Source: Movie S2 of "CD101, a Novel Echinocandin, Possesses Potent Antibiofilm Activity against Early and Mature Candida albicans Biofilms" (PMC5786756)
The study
The authors grow biofilms of the yeast C. albicans (clinical strain SC5314) on silicone elastomer catheter discs and test CD101, an echinocandin (a class that blocks synthesis of the cell-wall polymer β-1,3-glucan), against early and mature biofilms.

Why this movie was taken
It is the low-magnification (x20) time-lapse of drug-exposed cells; an untreated control was filmed separately. Blastospores (yeast forms) adhered to the disc for 90 min, then 0.25 µg/ml CD101 was added and the disc kept at 37°C. Single-panel phase contrast, inverted microscope, no fluorescent marker, grey levels only. Filming ran from 0 to 16 h; frame interval and scale bar are not given. The yellow and whitish arrows were added by the authors to mark sites of interest and are not part of the specimen.

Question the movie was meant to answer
How do the growth and shape of adhered C. albicans cells behave over time in the presence of CD101?

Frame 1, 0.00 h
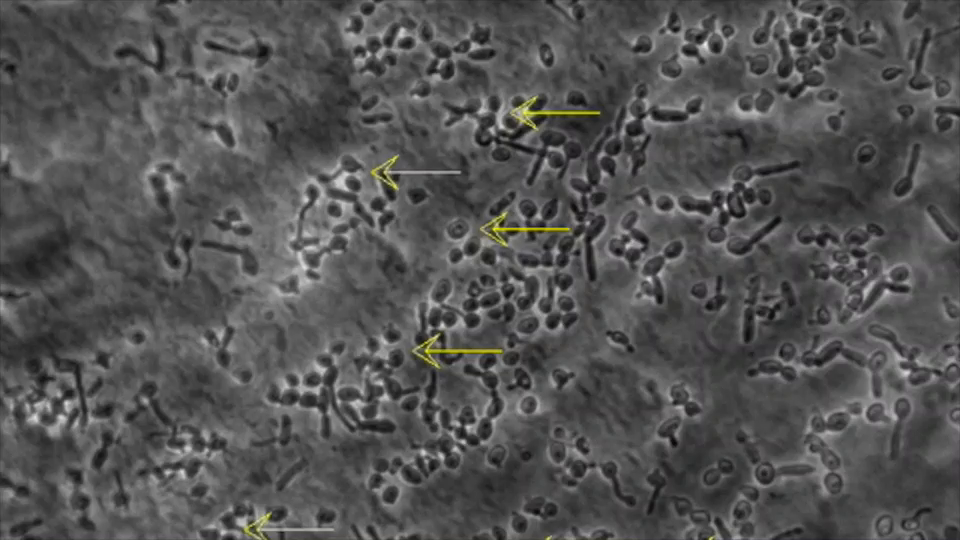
The film follows *Candida albicans* at the first step of biofilm building, when yeast-form blastospores have stuck to silicone and begun switching to filaments. Each cell is held against its own turgor by a wall of β-1,3-glucan, chitin and mannoprotein. Growth means inserting new wall locally: at a bud, or at the tip of a germ tube, where the membrane enzyme glucan synthase (Fks1) is concentrated in this species. Normally the tubes lengthen into hyphae that interlock into the biofilm's scaffold. CD101 inhibits that synthase, so the movie tests whether cells can still extend, bud and hold their shape, with growing sites expected to be most vulnerable.

At the start of filming the population looks alive and is already mixed. Many cells are compact ovals, single or in clusters, and some are paired like mother and bud. Others carry a short, straight, narrow tube, so filamentation had probably begun during the 90-minute adhesion. Most cells are phase-dark with smooth outlines, which fits dense cytoplasm inside an intact wall, although phase contrast cannot prove viability. A few show a pale ring around a dark centre, perhaps a large vacuole or slightly different focus. The silicone between clusters is still largely bare, with no hyphal mesh, and no drug damage is evident yet.

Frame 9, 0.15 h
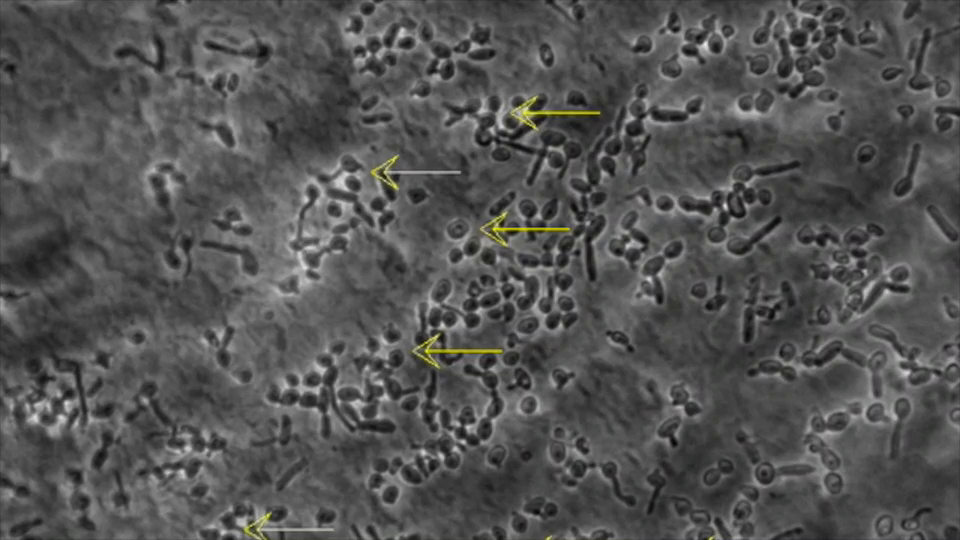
Nothing can be said yet about growth or damage, because these nine or so minutes hold a single picture of the *Candida* cells. Germ tubes, paired cells and outlines match the opening view in every detail, so their stillness is not evidence that CD101 has stopped tip extension, nor that walls are coping with it.

Even a genuine nine-minute gap would be a weak test. In the authors' untreated control, germ tubes lengthen by roughly one to two yeast lengths per hour in the first two hours, so an unhindered tube would gain only about a quarter of a yeast length here. That control also starts extending within its first half hour, so a long growth lag after adhesion is not expected, although it is a different field. The useful starting point is structural: short tubes and compact cells with smooth, dark outlines, still carrying whatever wall they built before the drug arrived.

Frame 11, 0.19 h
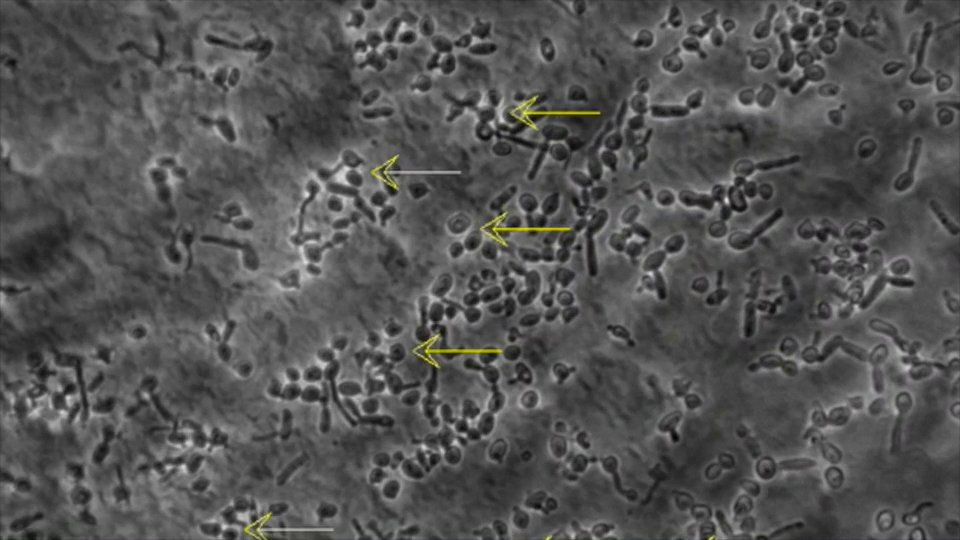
The adhered *Candida* cells still show no clear growth or damage in the first new picture since the start. The long germ tube on the left and the cell bearing two projections keep their lengths and angles, mother-bud pairs look the same size, and most outlines remain smooth and phase-dark. The whole field shifts while neighbouring cells keep their spacing, so the cells stay anchored to the silicone.

New pictures arrive about every ten minutes of labelled time, so this view probably samples some ten minutes of exposure, not two. At the untreated control's early pace, a tube would have added only about a quarter of a yeast length, too little to judge here. Unchanged shape therefore doesn't show whether CD101 has reached or inhibited glucan synthase. Even if synthesis has stopped, wall made before exposure could still be bearing turgor.

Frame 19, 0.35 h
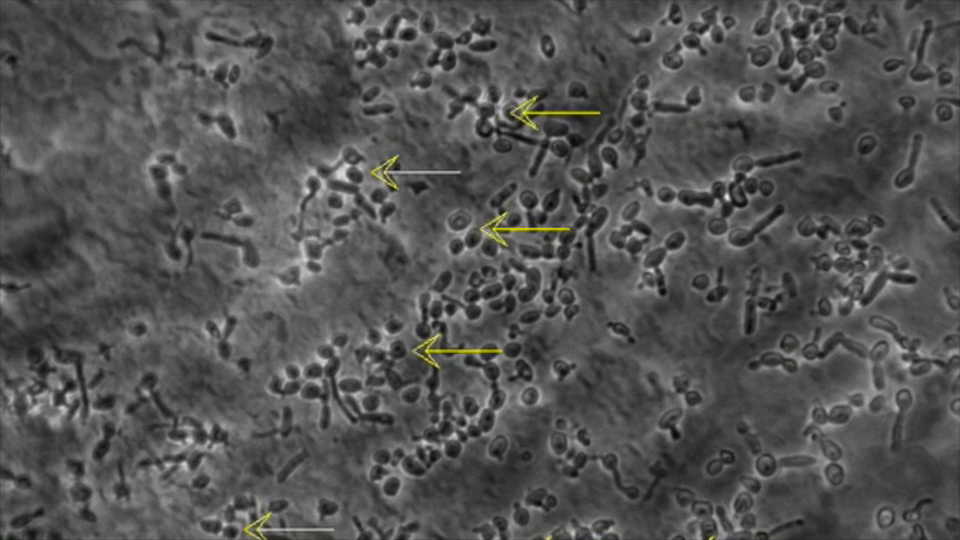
The first *Candida* cells are probably losing turgor already, while the germ tubes show no extension. In one step at 0.35 h, the long straight tube just beyond the tail of the middle arrow becomes about a fifth thinner, and the short thick filament to the right of the top arrow narrows by about a quarter. Neighbouring tubes keep their width in the same step, so a focus change is unlikely. A turgid tube that suddenly becomes slimmer has probably leaked through its membrane and let its stretched wall recoil.

This is early for an echinocandin, which must first let a wall run short of new glucan, so cells caught in the middle of active extension may be the ones to fail first. That is a guess. Most cells, including the other straight tubes, keep their shape. At the untreated control's early pace a tube would add only about a quarter of a yeast length in these ten minutes, so the absence of lengthening is still a weak sign.

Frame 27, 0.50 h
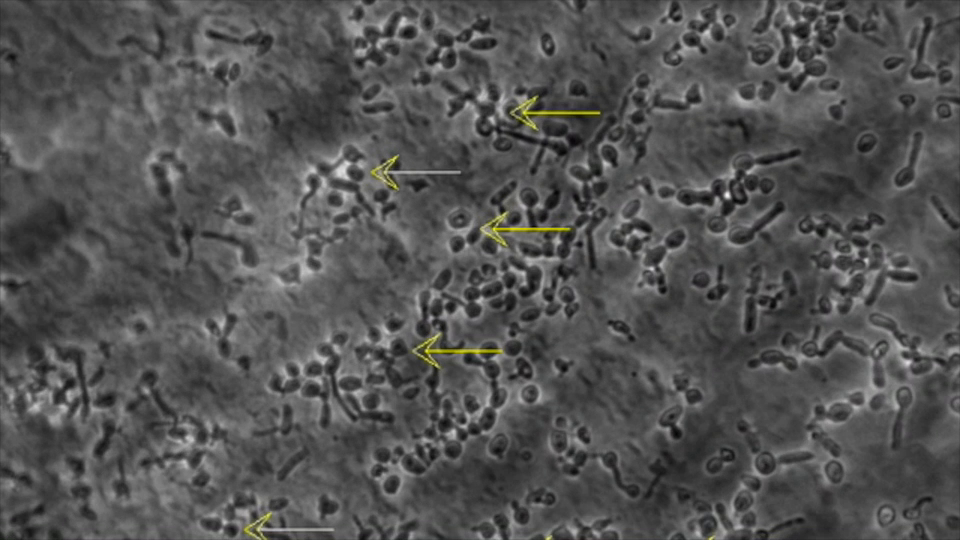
The *Candida* cells that began to fail ten minutes ago carry on collapsing, and others join them. The straight tube beyond the middle arrow, which had thinned first, now loses its mother cell as well: the large bright-edged body at its upper end becomes a small, ring-like remnant, so tube and mother probably shared one leaking compartment. A round, pale cell in the upper clusters also shrinks to a smaller, irregular ring. Both changes come in one step while adjacent cells hold their outlines, so deflation is likelier than tilting or focus.

The tube to the left of the clusters, the cell with two projections and the straight tubes on the right keep their lengths. In about 20 minutes an untreated tube would have gained roughly half a yeast length at the control's early pace, so a stall in tip growth is now plausible. The untreated control shows no long lag at this stage, which favours CD101 as the cause, though it is a separate field. Buds show no clear enlargement.

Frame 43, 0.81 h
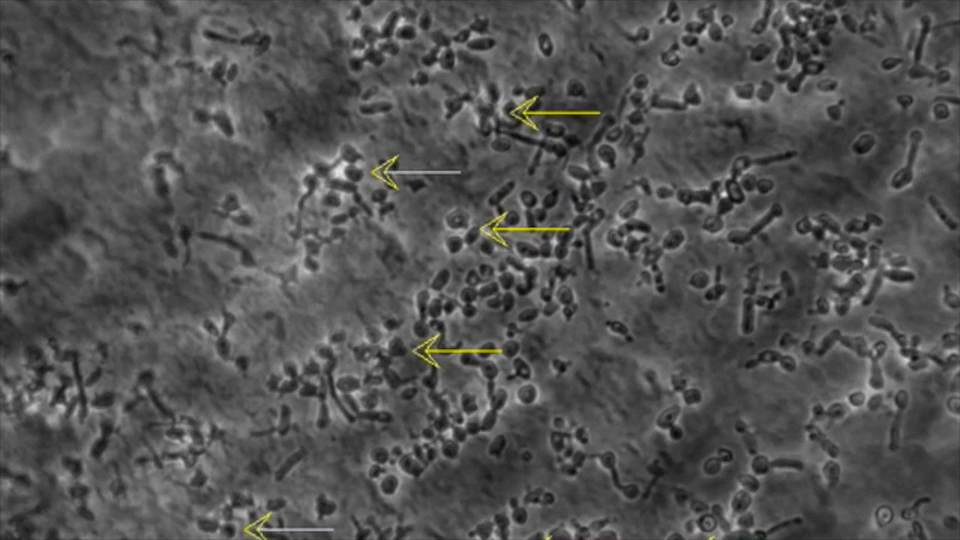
Some germ-tube tips are starting to swell instead of extending, which is what a tip short of new β-1,3-glucan should do if membrane and turgor keep pushing. The isolated germ tube at the far right keeps its outline until 0.58 h; from 0.65 h its tip becomes paler and rounder, and by 0.81 h its outline is about a quarter wider, while its mother and shaft keep their form. The tube-bearing cell just below the dense small cluster on the right also forms a small knob at its tip. Growth machinery is concentrated at the apex, so that is where missing glucan should show first.

Other cells deflate. The tube above that cell thins at 0.65 h as its pale mother shrinks, and the knobbed cell's own mother becomes smaller and darker at 0.81 h. No tube lengthens, although an untreated one would have added about one yeast length since the first new view at the control's early pace. Most other cells keep their shape, so arrest is wider than visible damage.

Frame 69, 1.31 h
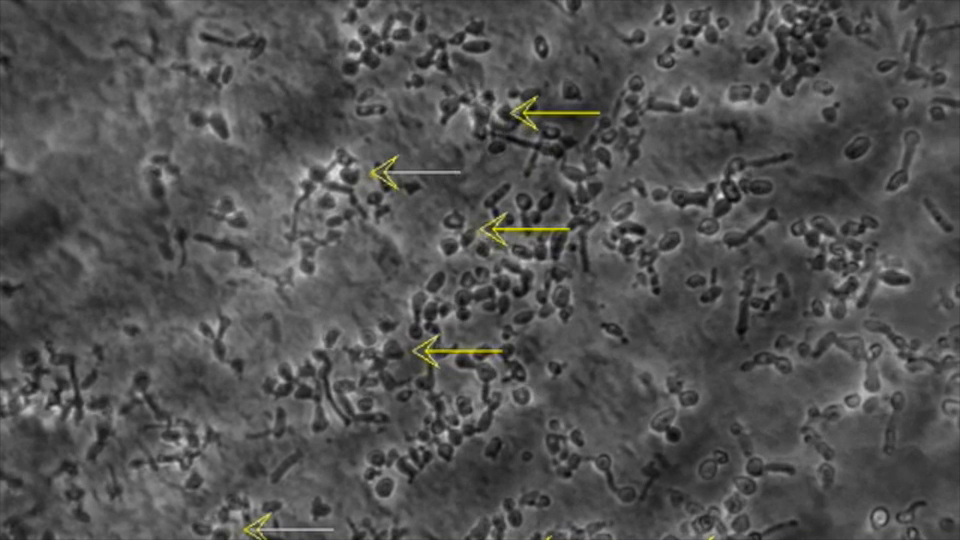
The far-right germ tube keeps ballooning at its tip, while more *Candida* mother cells collapse. By 1.31 h the tip's outline is about half as wide again as at the start, rounded and pale, whereas its shaft stays narrow: expansion has become isotropic and confined to the apex, as if wall there stretches without being reinforced. The mother of this same tube becomes narrower and notched around 1.15 h while its tip goes on swelling, so mother and tip probably no longer share one pressure. A septum could isolate them, but none is visible.

The upper cell beside the middle arrow shrinks from a rounded, pale-ringed body to an irregular ring at 1.00 h and doesn't recover, and a pale oval below the top arrow darkens and shrinks at 1.31 h. An isolated oval at the far right has instead enlarged. No germ tube lengthens, although an untreated one would probably have added half to one yeast length. Swelling and deflation are both still confined to scattered cells; arrest is general.

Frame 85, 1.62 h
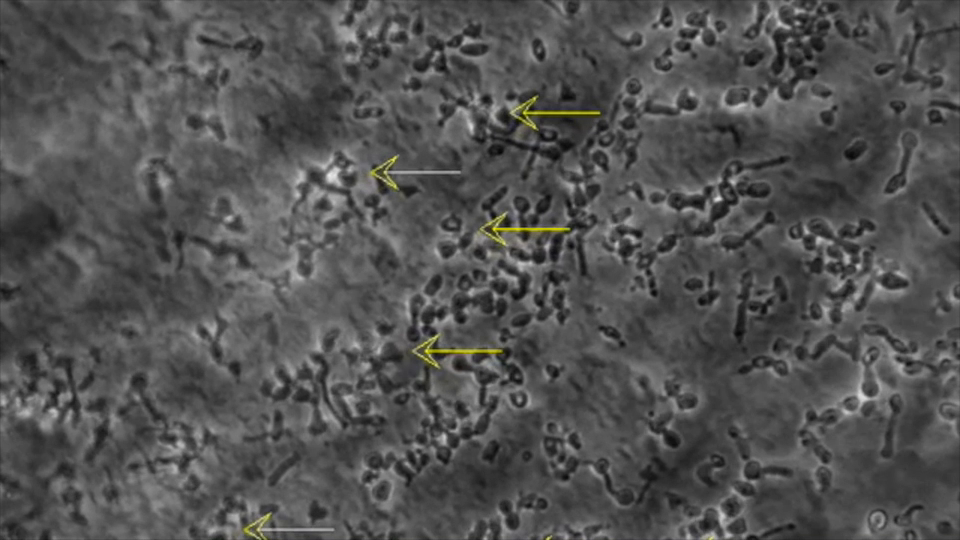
More *Candida* cells are probably losing turgor and collapsing. In the central field, a pale, rounded oval right of the middle arrow shrinks to a narrow, darker body at 1.46 h and stays that way, as does another pale oval in the cluster below that arrow. Two more ovals to their right follow by 1.62 h. The large isolated oval on the far right, which had enlarged over the preceding hour, also ends smaller and darker, so at least this cell swelled before it failed. Each change is abrupt, but cells take their turn while close neighbours keep their outlines, which argues against focus and tilting.

A wall short of new glucan would probably yield until the membrane leaks or ruptures, letting the cell deflate. No ejected contents are visible, so lysis remains an inference. The ballooned tip of the far-right germ tube holds its enlarged size. Germ tubes still don't lengthen, and most other cells hold their shape, perhaps because their older wall still carries the load.

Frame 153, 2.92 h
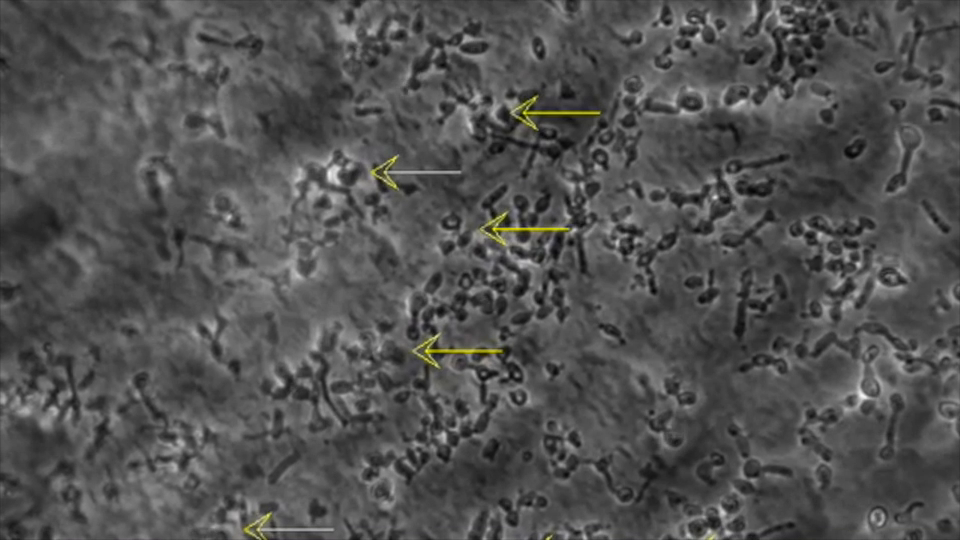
Germ-tube tips are now the clearest sites of damage: they inflate instead of extending. The tip of the isolated far-right tube grows from a modest knob to a pale balloon, its outline about twice its original width by 2.92 h, while shaft and mother stay narrow and dark. This slow, steady expansion means the tip still holds turgor and its membrane is intact; the paling fits dilution of cytoplasm or an enlarging vacuole. Another tube lower on that side ends in a smooth, widening bulb, and a third forms a small knob exactly at its tip.

One filament just above them shows the next stage. Its end swells as a smooth, dark oval until 2.7 h, then within one ten-minute step becomes a bright-rimmed body with condensed contents, and stays so. Probably the membrane gave way there. Several ovals in the central and upper clusters also become rings.

No tube lengthens and no hyphal mesh forms. The untreated control is already a meshwork by this time. Many compact cells remain dark.

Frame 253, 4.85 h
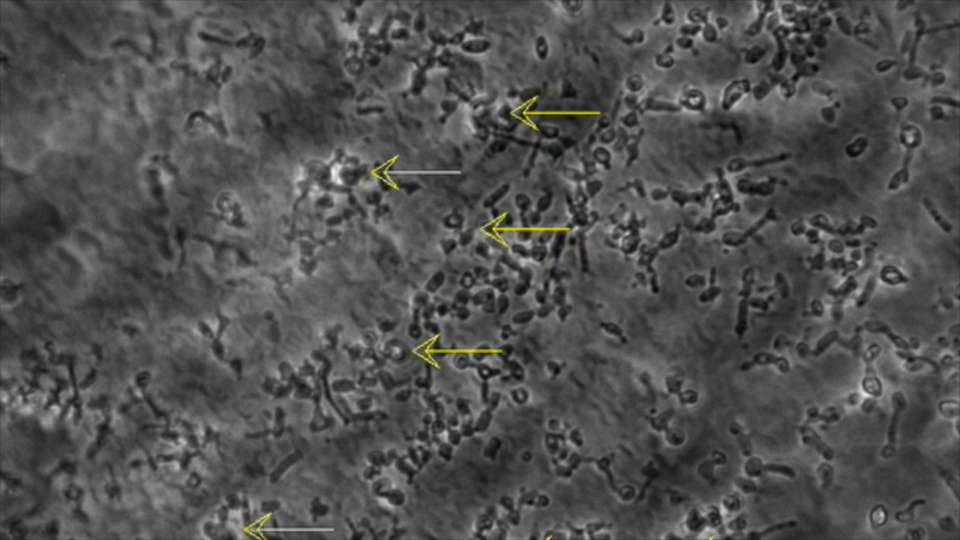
The far-right germ tube now shows both stages of failure in one cell: its tip swells, then bursts or leaks. The balloon keeps widening until about 3.4-3.6 h, to a little over twice its original outline, shrinks at 3.73 h, and by 3.9 h is a small ring around condensed, bright contents, little more than half as wide. Its shaft pales in the same steps. A wall that recoils this far and this fast must have been stretched by turgor, so the membrane probably failed within about 20 minutes.

Other cells are at their own stages. The dim body at the lowest yellow arrow enlarges slowly, then at 4.54 h gains a bright interior and distinct rim and keeps them. A dark oval near the upper right becomes an irregular shell. At the top yellow arrow, a pale arch appears over small cells from about 4 h, and at the upper whitish arrow a dark cell begins to swell to a grey ball.

Germ tubes gain no length and many compact cells stay phase-dark. Arrest with asynchronous tip failure fits a growing end deprived of glucan, which a simple lag would not explain.

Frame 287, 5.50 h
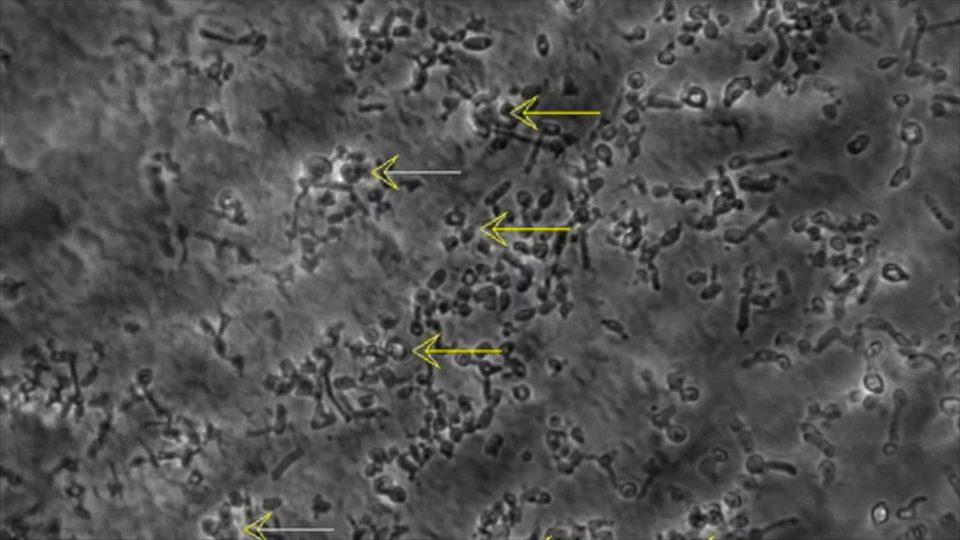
The clearest new failure is swelling at the upper whitish arrow. A *Candida* cell on the side of the cluster away from the arrow, already enlarging, becomes a large, round, pale-grey balloon, distinct by 5.50 h beside the bright gap in the cluster. Probably its wall, short of new β-1,3-glucan, is yielding to turgor while the membrane still holds. Vacuole expansion or slight refocusing may exaggerate the change, since this crowded cluster also sharpens overall.

At the top yellow arrow, the pale arch over the small cells persists and thickens, so something there is probably also beginning to round up.

Cells that have already failed don't recover: the burst tip of the far-right germ tube remains a small ring on its shaft, and the rounded cell at the lowest yellow arrow keeps its bright interior. Germ tubes gain no clear length, although an untreated one would have added about one yeast length at the control's early pace. Many compact cells remain phase-dark. They aren't growing, but phase contrast can't say whether they survive.

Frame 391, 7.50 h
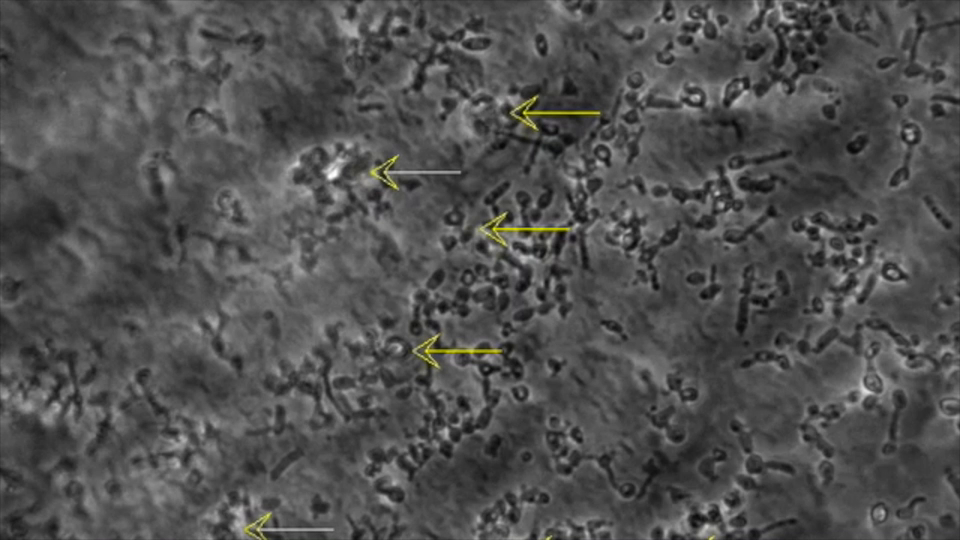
Two sites are changing steadily while the rest of the *Candida* population stays arrested. At the upper whitish arrow, swelling is turning into breakdown and spreads through the cluster. The rounded body nearest the arrow is dark until 6.3 h, then from 6.46 h is a pale, grainy patch that doesn't recover, probably a cell that has leaked. The far-side balloon persists, a second, smaller ring swells beside it from about 6 h, and the cluster's outline begins to spread beyond its original cells. Focus softens at 7.50 h, so the far-side balloon's blurring there is not collapse.

At the top yellow arrow, the arch closes downward over small cells. By 7.2 h it outlines an upright oval, longer than two yeasts, with small dark and bright bodies inside. A single wall-weakened cell bulging upward, or several failing cells sharing an outline, would both look like this.

Germ tubes gain no clear length in two hours, when untreated tubes would have added two to four yeast lengths at the control's early pace, and no mesh forms. Many compact cells remain phase-dark: arrested, but not visibly lysed.

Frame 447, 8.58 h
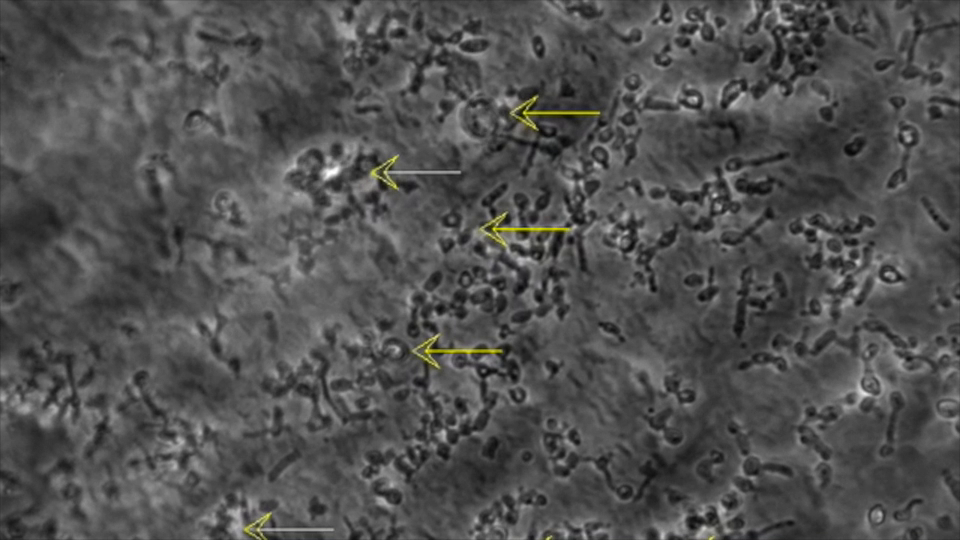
The body at the top yellow arrow is ballooning. Its oval outline is complete by 7.8 h and then widens sideways, from about one and a half to more than two yeast widths by 8.58 h, mainly by its free side pushing outward, while the interior stays grey and grainy. It moves outward in successive pictures, so this is expansion, not just the refocusing around 7.8 h that sharpened its rim. Turgor is probably still stretching some boundary: either one glucan-starved cell, or a group of failing cells under a common outline.

The cluster at the upper whitish arrow also spreads. Grainy material now extends beyond the original cells on both sides of the bright gap, and the small second ring stays visible at 7.8 h, then is lost among it. This is probably swollen cells leaking and their contents staying in place, although cells crowded at different heights would add to the texture.

The pale-ringed cell at the lowest yellow arrow holds its shape. Germ tubes remain stalled, although untreated tubes would have added one to two yeast lengths, and many compact cells stay phase-dark.

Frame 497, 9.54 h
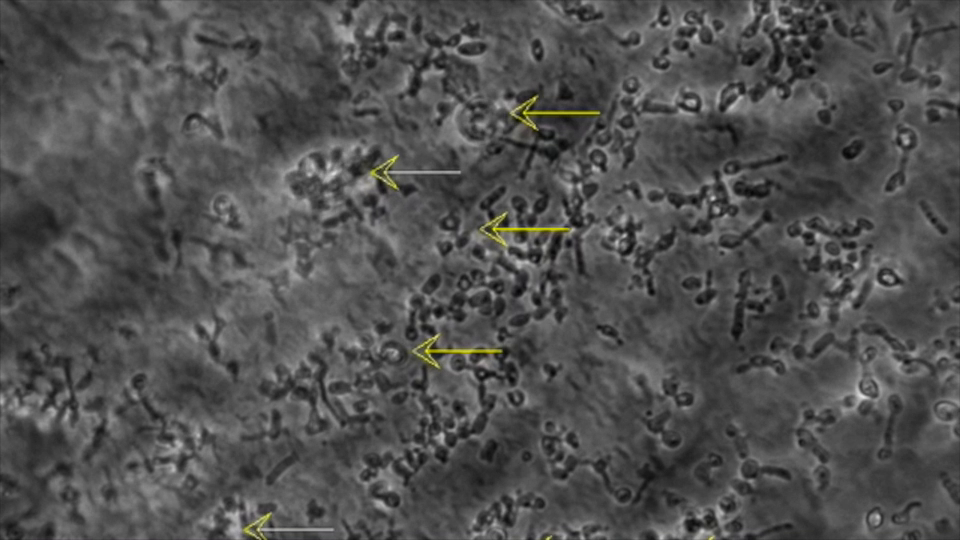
*Candida* cells at the upper whitish arrow appear to be spilling or breaking up. From about 8.8 h, fine grains and short parallel streaks replace the smooth swollen outlines on the cluster's far side and below its bright gap, and they persist in every later picture of this interval while neighbouring yeasts keep their contours. The authors report string-like contents released after 9 to 10 h in this film. The texture fits that, but the magnification can't show a tip opening, so release is the likely reading, not something directly seen. The bright streak in the middle remains.

The big grainy body at the top yellow arrow gains its last little width early in the hour and then holds it. Some boundary, wall or membrane, must still contain it, and rounded shapes inside could be vacuoles, condensed remnants or separate cells. The pale-ringed cell at the lowest yellow arrow persists.

Germ tubes gain no clear length, although untreated tubes would have added one to two yeast lengths at the control's early pace. Many compact cells remain phase-dark, probably because walls built before the drug still hold turgor.

